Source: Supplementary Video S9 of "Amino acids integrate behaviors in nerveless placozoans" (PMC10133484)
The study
The authors film Trichoplax adhaerens (Grell's strain H1), a small flat animal without recognised neurons or muscles, with and without food, and test how added small molecules affect its locomotion and feeding.

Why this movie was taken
It is one of the tests of glycine on animals on food. Several freely moving animals (usually 8-12 per experiment) are filmed in a glass Petri dish of artificial seawater carrying a biofilm of the cyanobacterium Oscillatoria. The same dish is recorded before and after glycine is added to 0.3 mM, about midway through the movie. No fluorescent marker is used: a camera in macro mode views the dish on a wet black background, lit from the sides by a thin layer of light. Single panel, 10X magnification, 600X time-lapse; photos were taken every 10 or 30 s (which one is not stated for this movie). No scale bar is visible.

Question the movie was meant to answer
Does adding glycine change what the animals do on a food biofilm, and if so, how and how soon?

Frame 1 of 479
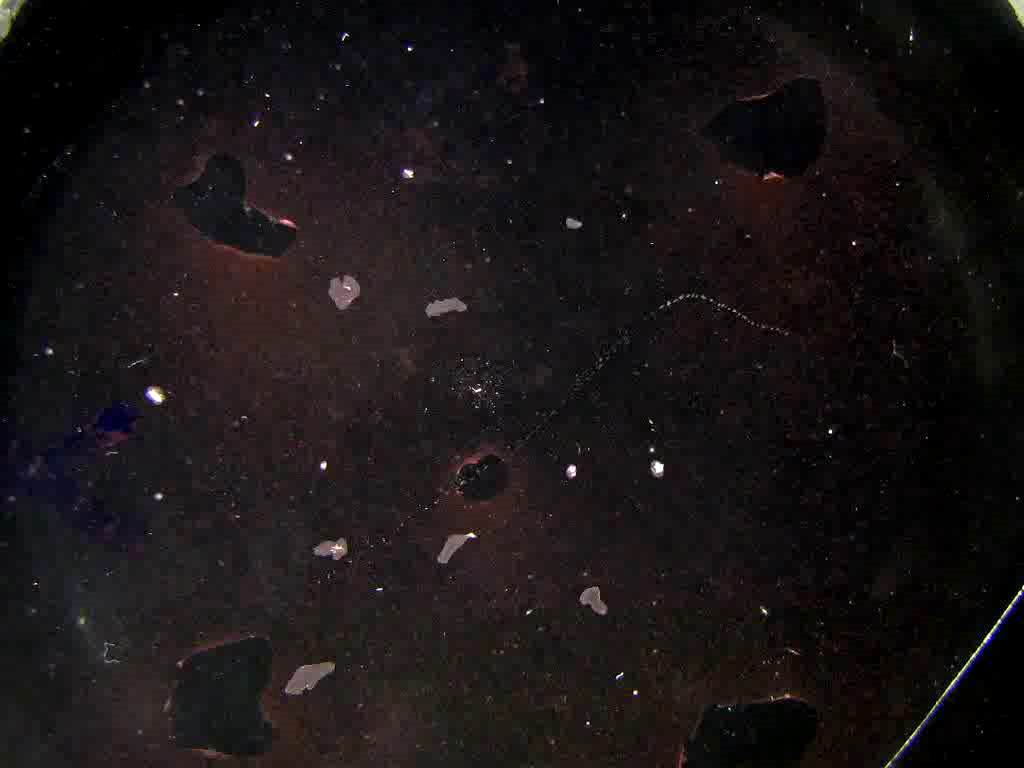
Each pale, flat patch is probably a whole *Trichoplax*: two thin epithelia enclosing a layer of branched fiber cells. From other work, cilia on the lower epithelium carry the animal along the substrate. Over food, those cilia stop, lower-side lipophil cells release granules that lyse algae, and neighbouring epithelial cells probably take up the products beneath the body [PMC4558020]. Without recognised neurons or muscles, the animal must coordinate this through secreted signals, including peptides and perhaps small molecules, together with contractile epithelial cells and mechanical coupling.

The experiment asks whether glycine in the water shifts the balance between gliding, pausing to feed and changing shape. Other studies implicate glycine as a chemoattractant and, at higher doses, a trigger of contraction; placozoan glutamate-type receptors that respond to glycine are one possible route [PMC12226733].

This is the untreated baseline. About seven spread animals are scattered separately over the *Oscillatoria* film, some rounded and others elongated or lobed, as expected of a body with no fixed outline. Several compact bright bodies could be further, folded animals or debris. The film also has several sharp-edged bare gaps, much larger than any animal; these are probably torn or lifted film rather than grazed patches, though grazing cannot be excluded. One frame cannot show who is gliding or feeding.

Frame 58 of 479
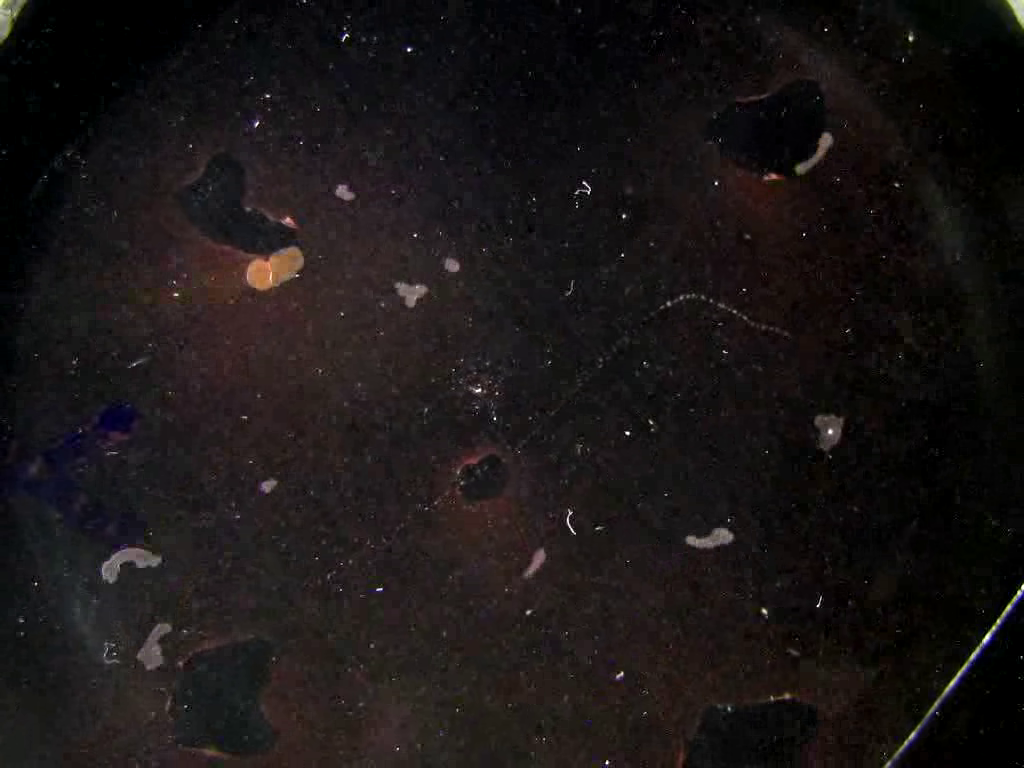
Before glycine, the animals show two states: most glide and reshape continually, while two stop to feed. The first settles at the edge of a bare gap, rounds up, then spreads into a thin disc, still pale, before strong colour appears under its centre. The second arrives beside it, also flattens into a disc, and colours only later. That order suggests ciliary gliding stops first, the body spreads over its food, then lipophil secretion lyses *Oscillatoria*, and released pigments, probably phycobiliproteins, accumulate under or within the body. Spreading at the start of a feeding pause is known from other work [PMC4558020]. As the tint deepens the pair draws in by roughly a sixth in area, so part of the deepening may be concentration rather than new lysis. The pair meet along a sharp seam, so they stay separate bodies. Film piled up at the torn edge may offer a richer meal, or the first feeder's products may attract the second; two animals cannot decide this.

Several compact bright bodies unfold into gliders, giving about twelve animals; folding is therefore reversible and probably followed the animals' recent handling. The gaps have not visibly grown, favouring tears over grazing.

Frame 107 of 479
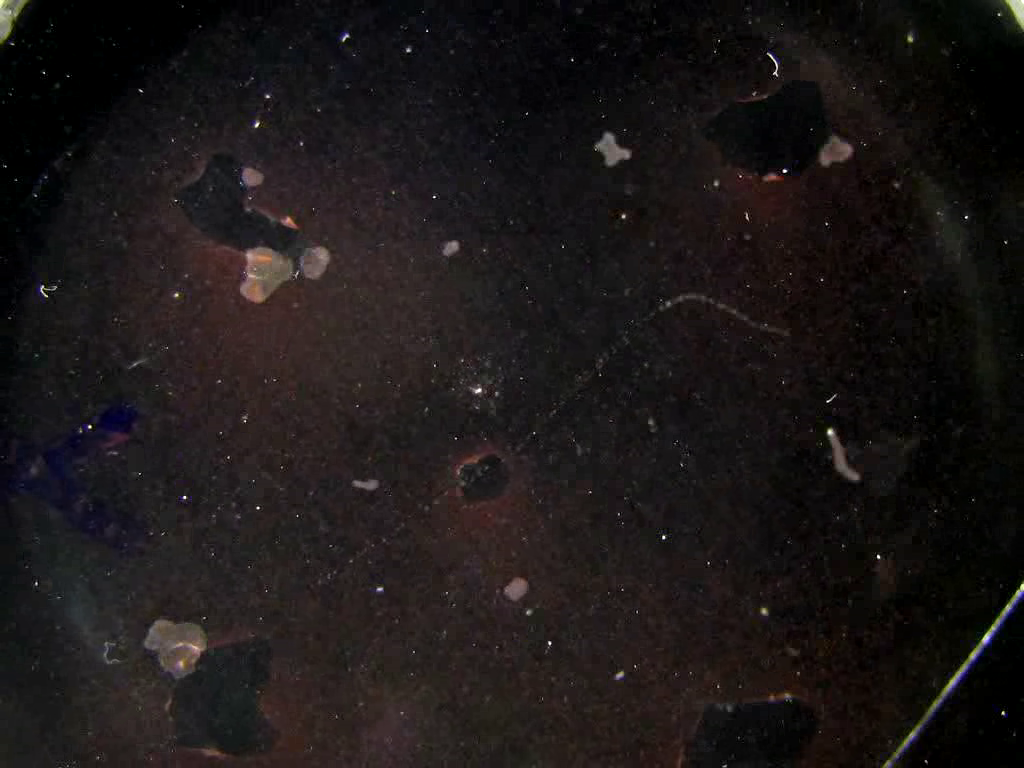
Still apparently at baseline, the animals cycle between gliding and feeding, and feeding becomes shared. The original pair loses its strong colour as both bodies spread again by about half in area, then stays put and turns lobed. Probably the trapped pigment is thinned beneath the wider sheets, and dispersed, broken down or taken up as secretion wanes. Other animals colour as the pair fades, so lighting alone cannot explain the loss.

A lobed glider reaches the pair and rounds up beside it, and a smaller one settles farther along the same gap. At another gap, one glider stops and a second joins it along a seam; the two tint, and spread ragged margins then draw in smooth-edged, repeatedly, without leaving. These arrivals strengthen the case for local attraction, but food, shared products and contact remain inseparable.

The animal at a third gap compacts, colours, then pales and loosens. Another makes a similar pause on open film before stretching out, so an edge is not required. One large animal keeps gliding throughout. Pausing, clustering and resuming therefore need no added glycine.

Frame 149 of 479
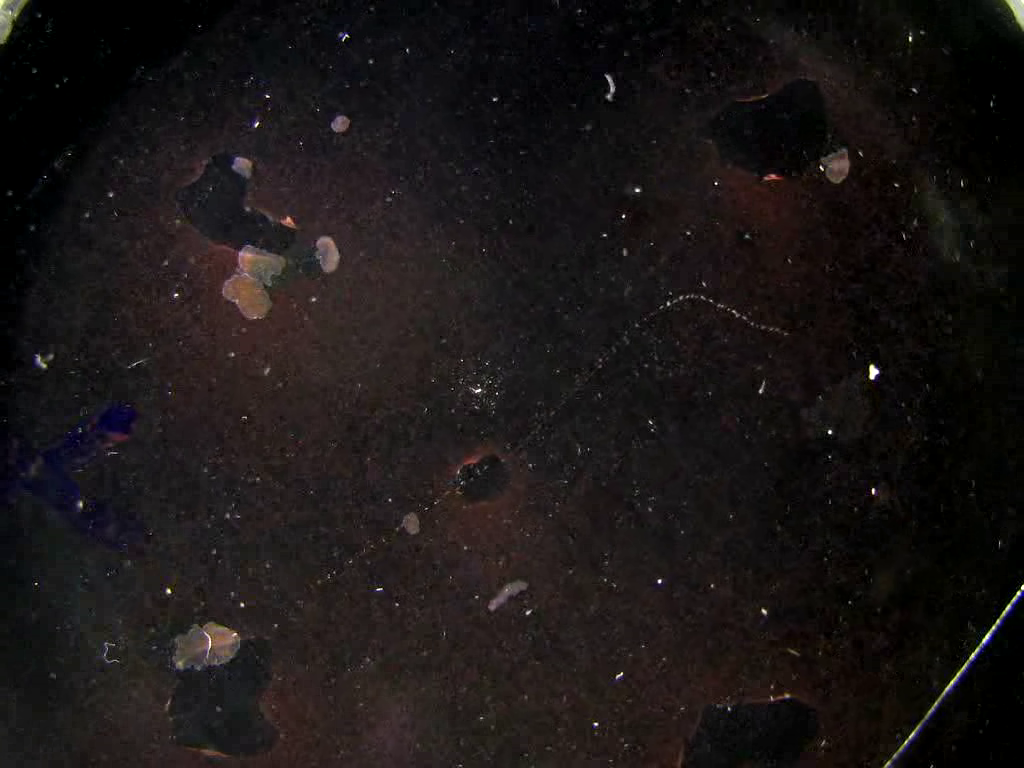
Before glycine, the animals feed in repeated cycles of spreading and drawing in. The original pair, now larger in outline, is widest near frames 122 and 149 and smallest near 134, and is most strongly tinted when drawn in. Probably the sheet spreads while cilia pause and lipophils secrete, then contraction concentrates or gathers the lysate for uptake. One member separates partly from its partner, rounds up and regains strong colour, then spreads into a lobed shape; the film left between the two already looks altered. Lysing fresh film after a small shift in position would explain why they repeat it without travelling. The animal at another gap also compacts and colours again, then loosens and pales without leaving.

The joined pair elsewhere spreads ragged margins, draws in, spreads again and creeps along the edge, its seam intact: two bodies cycling without fusing.

Two small gliders stop and hold on open film, still pale, so stopping need not mean lysis. The large glider makes a wide loop, then within seven frames collapses into a tiny bright body. Probably epithelial and fiber-cell contraction folds it, since earlier bright bodies unfolded; strong contraction therefore also occurs without added glycine.

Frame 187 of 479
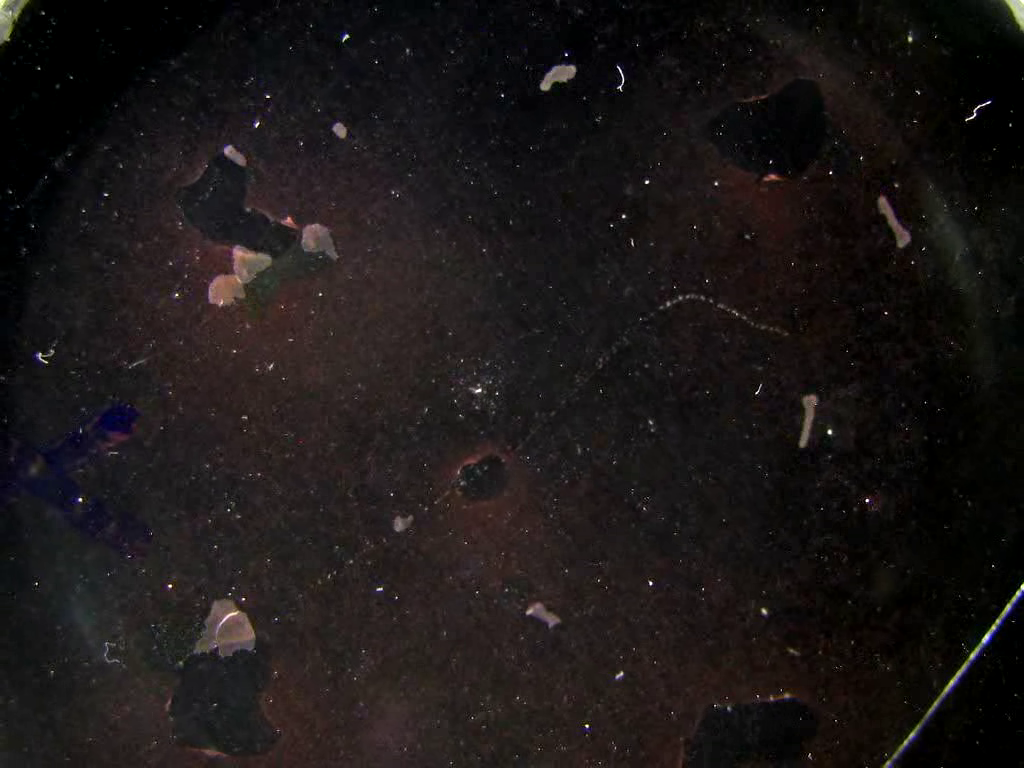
Probably still before glycine, feeding leaves a mark on the food. Where the original cluster and the joined pair have shifted, the film they uncover differs in colour from the untouched biofilm. Lipophil secretion has probably lysed *Oscillatoria* there, removing its phycobiliproteins while leaving residue. This strengthens the case for digestion under the body and suggests the pigment seen in feeders came from that film. The large gaps remain unchanged, so grazing is more likely to produce these altered patches than sharp-edged holes.

The feeder at the far gap compacts and colours once more, then pales, stretches into a strip and glides away. A bout can therefore end in departure, probably as ciliary beating resumes, with local food depletion one possible trigger. The cluster and the joined pair stay, still reshaping.

The tiny bright body unfolds within six frames and loops away as a glider, so its collapse was reversible contraction, not injury. Another glider enters from beyond the view.

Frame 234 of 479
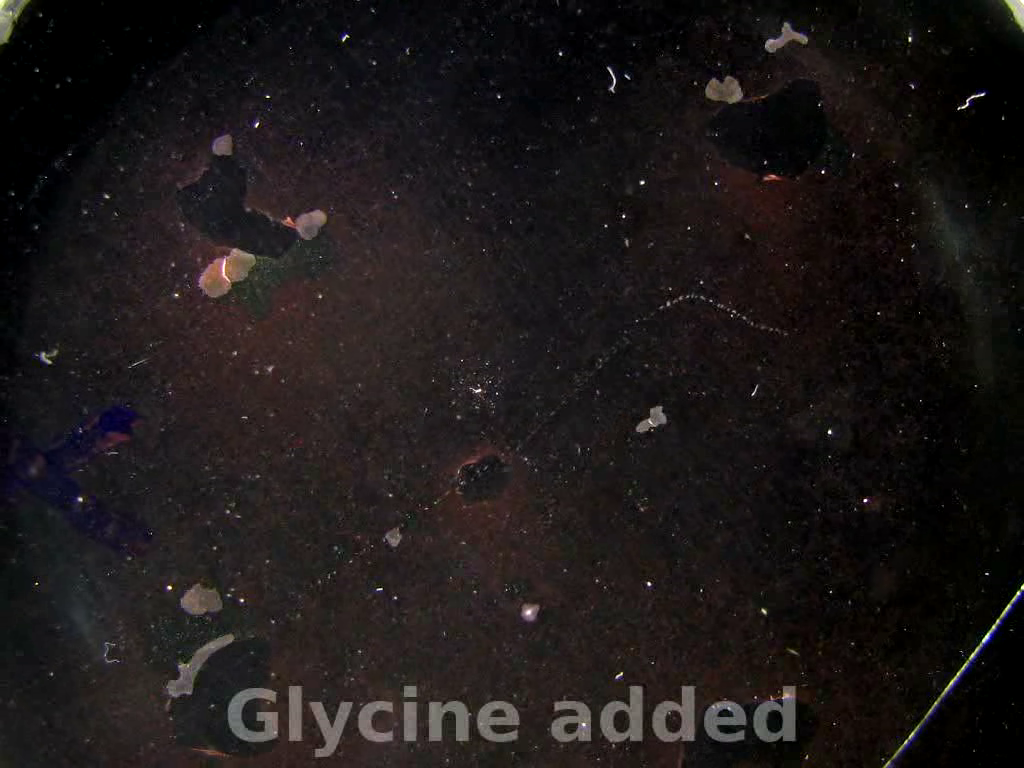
These changes are all still baseline: the label naming glycine begins to appear at the end, but suspended particles hold their places, so the drug has probably not yet been mixed in. A glider arrives at the far gap, rounds up at its edge, tints briefly, then spreads and turns lobed: another feeding bout begins without added glycine.

The original pair stays pressed together and keeps its rhythm, spreading near frames 195 and 222 and drawing in near 209 and again by the end, about 25 photo intervals per cycle. That regularity gives a yardstick for any drug effect.

The joined pair parts. One animal stays on film and is shrinking by the end; the other loosens beside it, confirming two separate bodies that had adhered or pressed together rather than fused. The second then stretches into a strip along the gap edge as the label appears; an earlier feeder did the same before leaving, so this cannot be credited to glycine.

One small glider has contracted into a bright knot and held it for many frames, while two larger ones keep gliding. There is no dish-wide contraction or halt. Any glycine effect must stand out from this mixed behaviour, and from stirring caused by the addition itself.

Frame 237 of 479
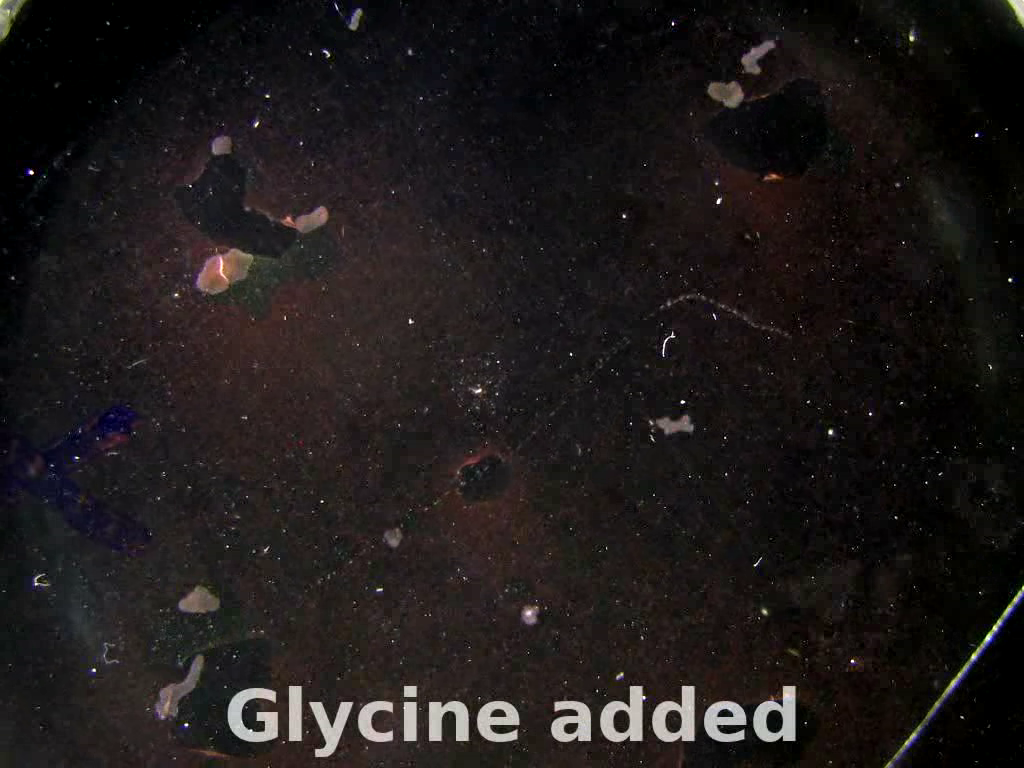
Glycine has probably only just reached the animals. Loose particles and fibres keep their places until the last frame, then scatter abruptly, as expected if the addition stirred the water, leaving the animals at most one photo interval of exposure.

They show no common response yet. The original pair stays tinted and pressed together at the drawn-in end of its cycle, and neither it nor the other resting animals are swept away, so they are probably held to the film by adhesion beneath the body. The animal resting on film near the lower-left gap continues a shrinkage that began before the stirring. The strip-shaped animal shortens along its gap, the central glider changes from bent to four-cornered, and another glider nears the far-gap feeder. A further animal had begun entering from the dish margin before the stirring. These ciliary and contractile movements match baseline, and the small bright knot remains contracted as before. If glycine acts through receptors, diffusion and signalling may still need time.

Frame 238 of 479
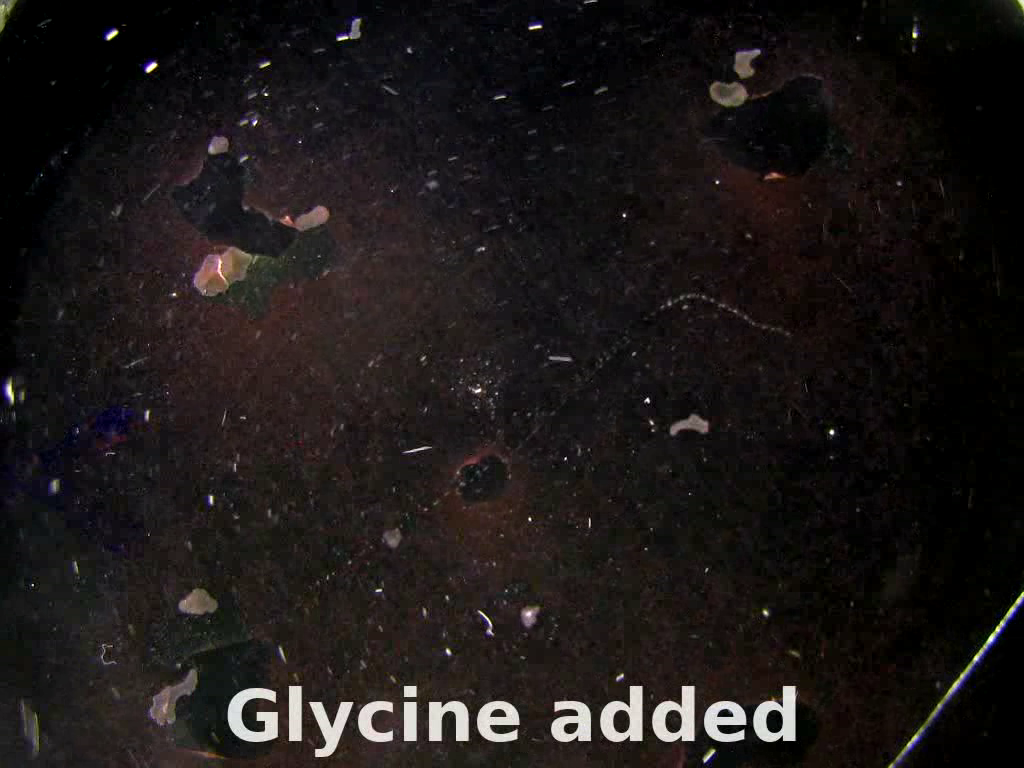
Glycine is probably being mixed into the water around the animals now, with no shared response yet. Suspended particles, sharp points before, are drawn into streaks running in different directions, so water is swirling during the exposure itself, and the animals have had only one or two photo intervals in the drug.

The animals resist the flow, probably because ciliary contact and adhesion hold the lower epithelium to the film. The original pair keeps its tint and seam, and the small bright knot stays contracted. Others change modestly: the central glider bends from four-cornered into an arch and shifts less than a body length, the strip-shaped animal shortens and widens at one end, and the newcomer draws in beside the far-gap feeder. Such contraction and gliding also occurred at baseline, so glycine, stirring or neither could be responsible.

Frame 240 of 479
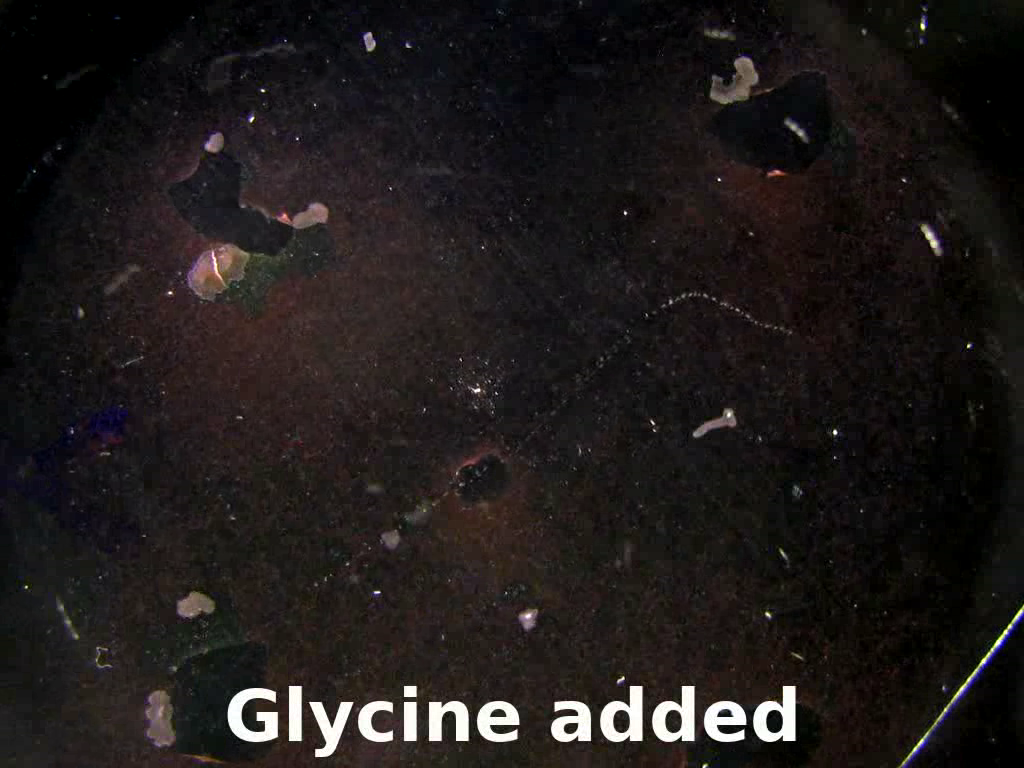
The original feeding pair is spreading, not contracting, two to three photo intervals after glycine was mixed in. Its outline has grown by nearly a quarter since the last drawn-in phase, its tint has thinned and its rim is scalloped, just as in each earlier cycle; contractile cells are probably relaxing on the usual schedule and feeding has not been broken off. The feeder beside it also starts to widen. The animal on film near the lower-left gap stays small, having shrunk since before the addition, and the small resting animal and bright knot hardly change.

Other shape changes are mixed. The strip-shaped animal shortens into a broader body with a scalloped margin, the far-gap feeder becomes lobed as the newcomer meets it, and the central glider straightens into a narrow strip with a bright, apparently folded end. Water is still streaking particles past, and ruffling, joining and folding all occurred at baseline, so neither glycine nor flow yet produces a recognisable shared response.

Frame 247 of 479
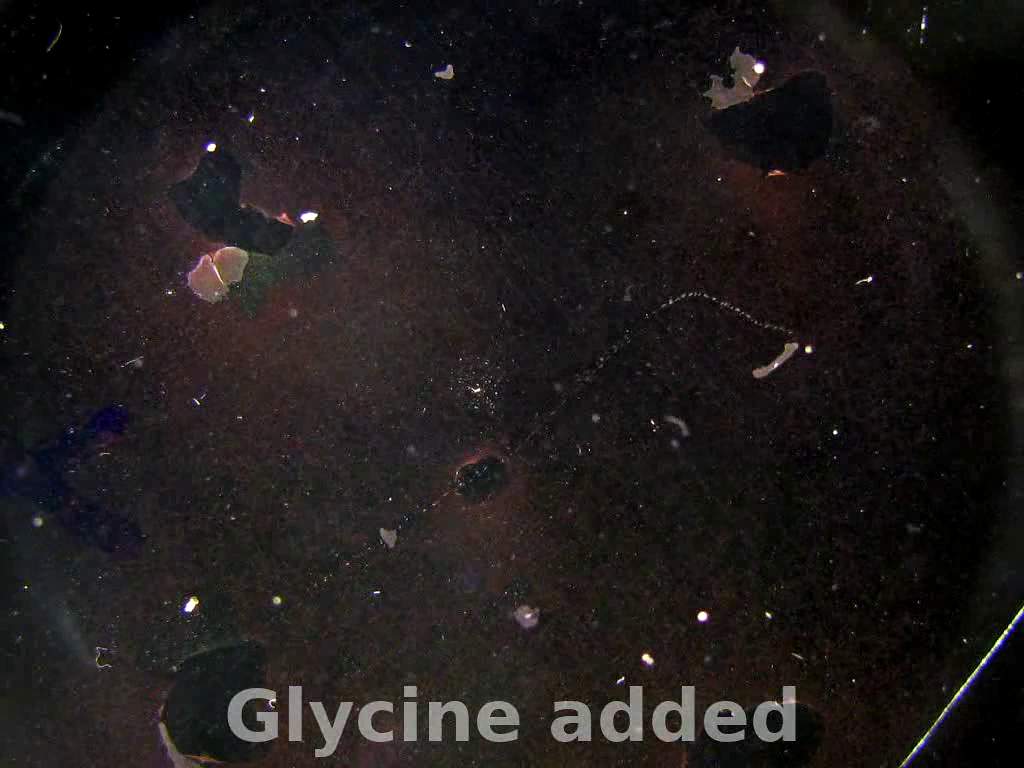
Several separate animals now fold almost together, the first change that stands out from baseline. Over frames 244-247, about six to ten photo intervals after the water was stirred, three resting animals collapse into tiny bright bodies. The feeder flanking the original pair had been spreading until the frame before, then curls with a bright rim and loses about three quarters of its outline in two intervals; its smaller neighbour along the gap loses over half in the same two. The animal near the lower-left gap, which had been shrinking since before the addition, folds over the same few frames. Contractile epithelial and fiber cells probably fold each body. Particles are sharp points again, so flow is not driving it directly, though delayed mechanical irritation remains possible. Near-simultaneous folding of animals out of contact suggests a shared cue in the water, perhaps glycine acting through receptors or secreted messengers.

The response is not universal. The central glider stretches out and travels on, the original pair is still spread and joined, and the old bright knot loosens into a small disc. The far-gap animals become ragged. Bright round spots newly present on open film may be settled particles, so I do not count them as contracted animals.

